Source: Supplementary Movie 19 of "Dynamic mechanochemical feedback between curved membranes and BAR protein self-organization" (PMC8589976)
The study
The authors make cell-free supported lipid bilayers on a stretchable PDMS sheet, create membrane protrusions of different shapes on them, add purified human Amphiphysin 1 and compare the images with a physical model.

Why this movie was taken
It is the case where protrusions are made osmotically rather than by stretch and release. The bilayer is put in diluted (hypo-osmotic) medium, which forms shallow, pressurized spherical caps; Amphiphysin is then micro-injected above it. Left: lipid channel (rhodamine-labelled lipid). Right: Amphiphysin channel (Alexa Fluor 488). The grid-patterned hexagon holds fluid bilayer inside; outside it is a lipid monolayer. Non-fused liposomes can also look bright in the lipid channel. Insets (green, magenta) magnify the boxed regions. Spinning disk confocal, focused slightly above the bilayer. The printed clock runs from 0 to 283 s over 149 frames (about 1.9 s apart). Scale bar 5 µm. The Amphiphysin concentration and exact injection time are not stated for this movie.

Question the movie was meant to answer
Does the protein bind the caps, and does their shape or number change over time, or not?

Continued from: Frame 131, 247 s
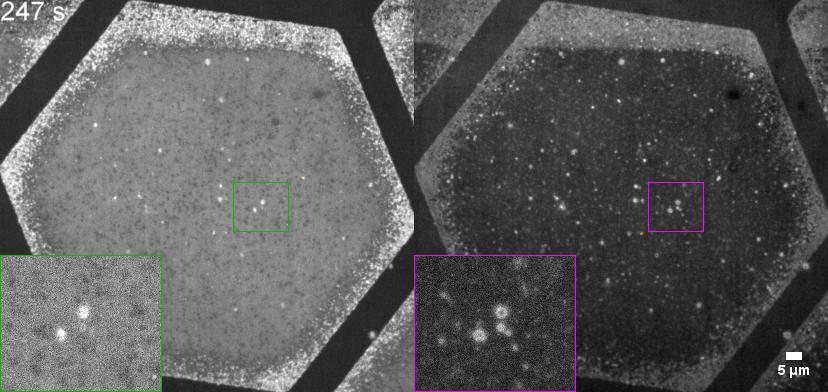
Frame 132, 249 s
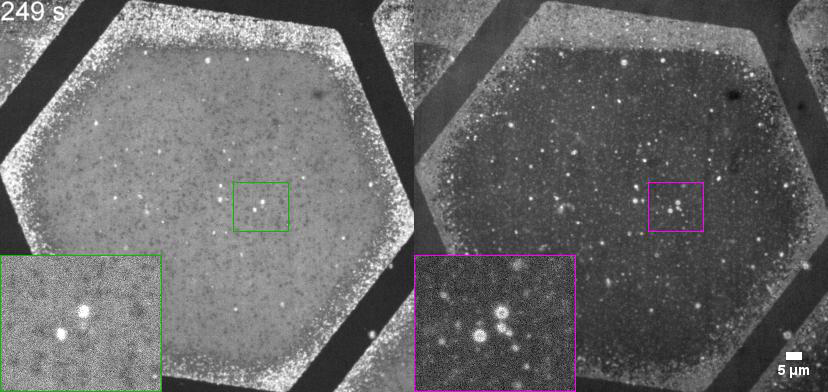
The coated caps come back into focus while the Amphiphysin channel brightens everywhere within about two seconds. The two prominent inset structures and the smaller bulge between them again show brighter, clearer rings at the same spacing and nearly the same diameter, and their lipid spots also brighten slightly. The softening up to 247 s was therefore mostly focus drift, and about 240 s of exposure has still not reshaped them.

Unlike at 157 and 211 s, the grid bars brighten as much as the flat bilayer, so the haze that built up earlier has risen further: probably unbound protein or a background change rather than new binding. The lipid-sparse patch brightens too but stays darker than even the bars, which missing bound protein alone cannot explain, so an object shadowing it remains likely.

Left of the inset, the beaded cluster opens into a short hooked strand, probably tethered membrane bending again rather than a tube growing.

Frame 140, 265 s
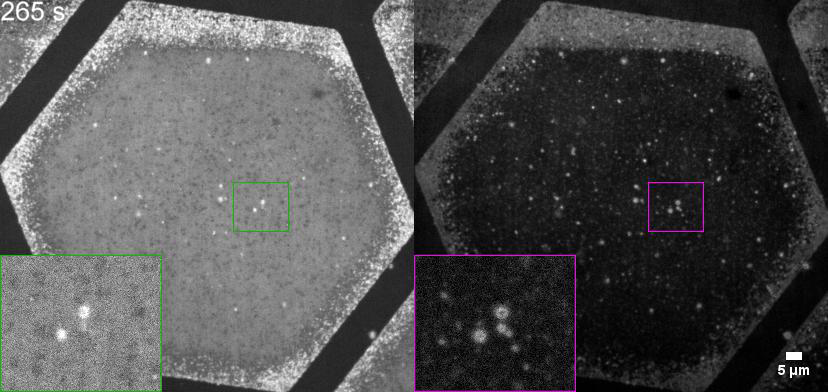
The unbound Amphiphysin, or whatever else lit the background at 249 s, disappears again while the caps keep their coat. The haze stays high until about 257 s, then falls steeply by 265 s over grid bars and flat bilayer together. The lipid signal barely changes, so focus alone is an unlikely cause; dilution of protein above the membrane, or less excitation or stray light, fits better.

The flat bilayer ends only slightly above the bars, by about as much as before the haze rose, so the episode left no lasting extra binding on flat membrane, though fast, weak binding remains possible.

Both prominent inset caps still show hollow rings at the same spacing and nearly the same diameter after about 255 s with protein. They look dimmer and softer as the haze beneath them goes and cap lipid slips slightly, so focus drift probably contributes. The smaller bulge and its neighbour blur together without clear merging, while the upper loose object and the beaded chain keep wandering.

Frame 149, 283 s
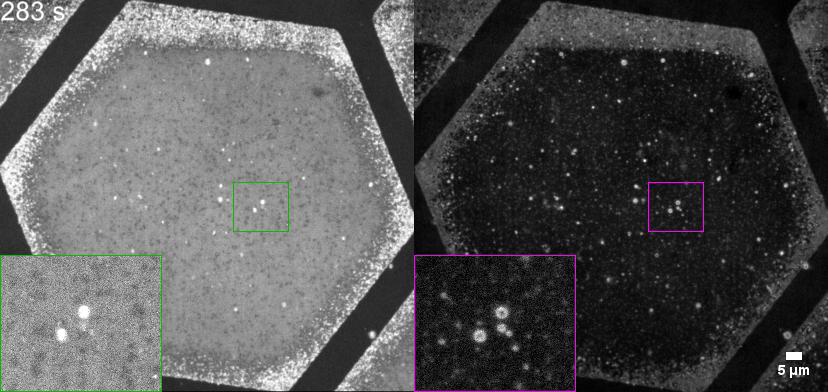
The caps end the movie coated with Amphiphysin but not visibly reshaped, after about 275 s with protein. Cap lipid, flat-bilayer lipid and the protein rings all fade to a low at 271 s, then rebound by 273 s while the grid bars stay dark. Restored focus explains this better than unbinding and rebinding. The rings return nearly to their best earlier brightness, so most of the coat is still there. The smaller bulge and its neighbour are distinct again, so they had not merged.

Both prominent inset structures have kept their spacing since one of them shifted at 10–11 s, and nearly the same ring diameter from first binding to the end, with no visible tubes, merging or loss. Pressure and tension may outweigh the bending that the bound protein can impose, or coverage may be too low; this movie does not separate them. A single focal plane could still miss small changes in height, and some round structures may be liposomes. The beaded chain keeps flickering, with one spot bright only near 279 s, as loosely tethered membrane would.

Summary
In diluted medium, water enters the space beneath the supported bilayer and raises it into caps, whose shape is set by pressure, tension and adhesion. From 0 to 8 s the prominent structures are steady and no Amphiphysin is detectable. After the labelled injection at 8 s, the protein channel saturates for one frame without any membrane pattern, probably at least partly stray light. By 10 s Amphiphysin decorates the raised membrane, and closed rings with dark centres at 11–13 s indicate a coat around hollow bulges.

The first ten seconds are also when membrane moves. One prominent inset structure slides about 0.65 µm at 10–11 s and then stays. Roughly a quarter of the brighter lipid spots (31 to 23) are lost by 19 s. Two compact coated bodies are replaced at 13–15 s by long protein-coated threads starting at the same places; the upper one then swings about that end until it fades from view by 81 s.

From 11 to 283 s the two inset structures keep their spacing and nearly the same ring diameter, about 1.5 µm across. Apparent fading reverses at 157, 211 (partly) and 273 s, mostly through restored focus. Haze that rises at 223–257 s lights the bars as much as the bilayer, so it is not binding. Binding to flat bilayer remains unresolved.

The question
Amphiphysin binds the raised membrane, and this part is answered clearly: no signal at 0 s, decorated spots at 10–12 s, and rings at 81 and 283 s. The followed ringed structures do not visibly elongate, merge, collapse or change diameter over about 275 s with protein.

For number and for the rest of the field, the answer is mixed. Bright lipid spots drop early, then change little. Some losses look like detachment, and two look like compact bodies drawn into tubes, with flow and protein acting at once. Mobile liposomes, focus drift and rings that liposomes also show mean that these need not be caps. One focal plane could miss height changes, concentration is unknown, and there is no protein-free injection. Resistance by pressure and tension is plausible, since tense membranes weaken BAR assembly in simulations (PMC4455092), but it is untested here. Coverage may matter: in another movie of this study (Supplementary Movie 20), similar ringed structures, already carrying protein, became compact or lobed bodies after a further Amphiphysin injection.

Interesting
1. The small bulge between the inset caps is faint in lipid but strongly decorated, and many small protein spots lack a clear lipid partner (12, 81 s). Amphiphysin may enrich on tighter curvature. Confidence is low to moderate, because display scaling hides densities. Unsaturated protein-to-lipid ratios against size, with a non-curvature-sensing membrane binder as control, would test this.

2. Compact coated bodies become threads roughly 15–25 µm long within about two seconds (13–15 s), while the inset structures do not. Loosely held membrane with spare area may yield where pressurized caps cannot. Confidence is fairly high that the threads replace those bodies, low that Amphiphysin rather than flow caused it. Buffer-only injection, a BAR-domain mutant and faster two-channel imaging with brighter lipid could separate them.

3. The smaller bulge and its touching neighbour stay distinct to 283 s, without visible growth of one at the other's expense. Each may enclose its own sealed water pocket, anchored by adhesion. Confidence in persistence is moderate, but in sealing low. A trapped soluble dye bleached in one bulge would reveal exchange, and lipid FRAP would test continuity with the bilayer.

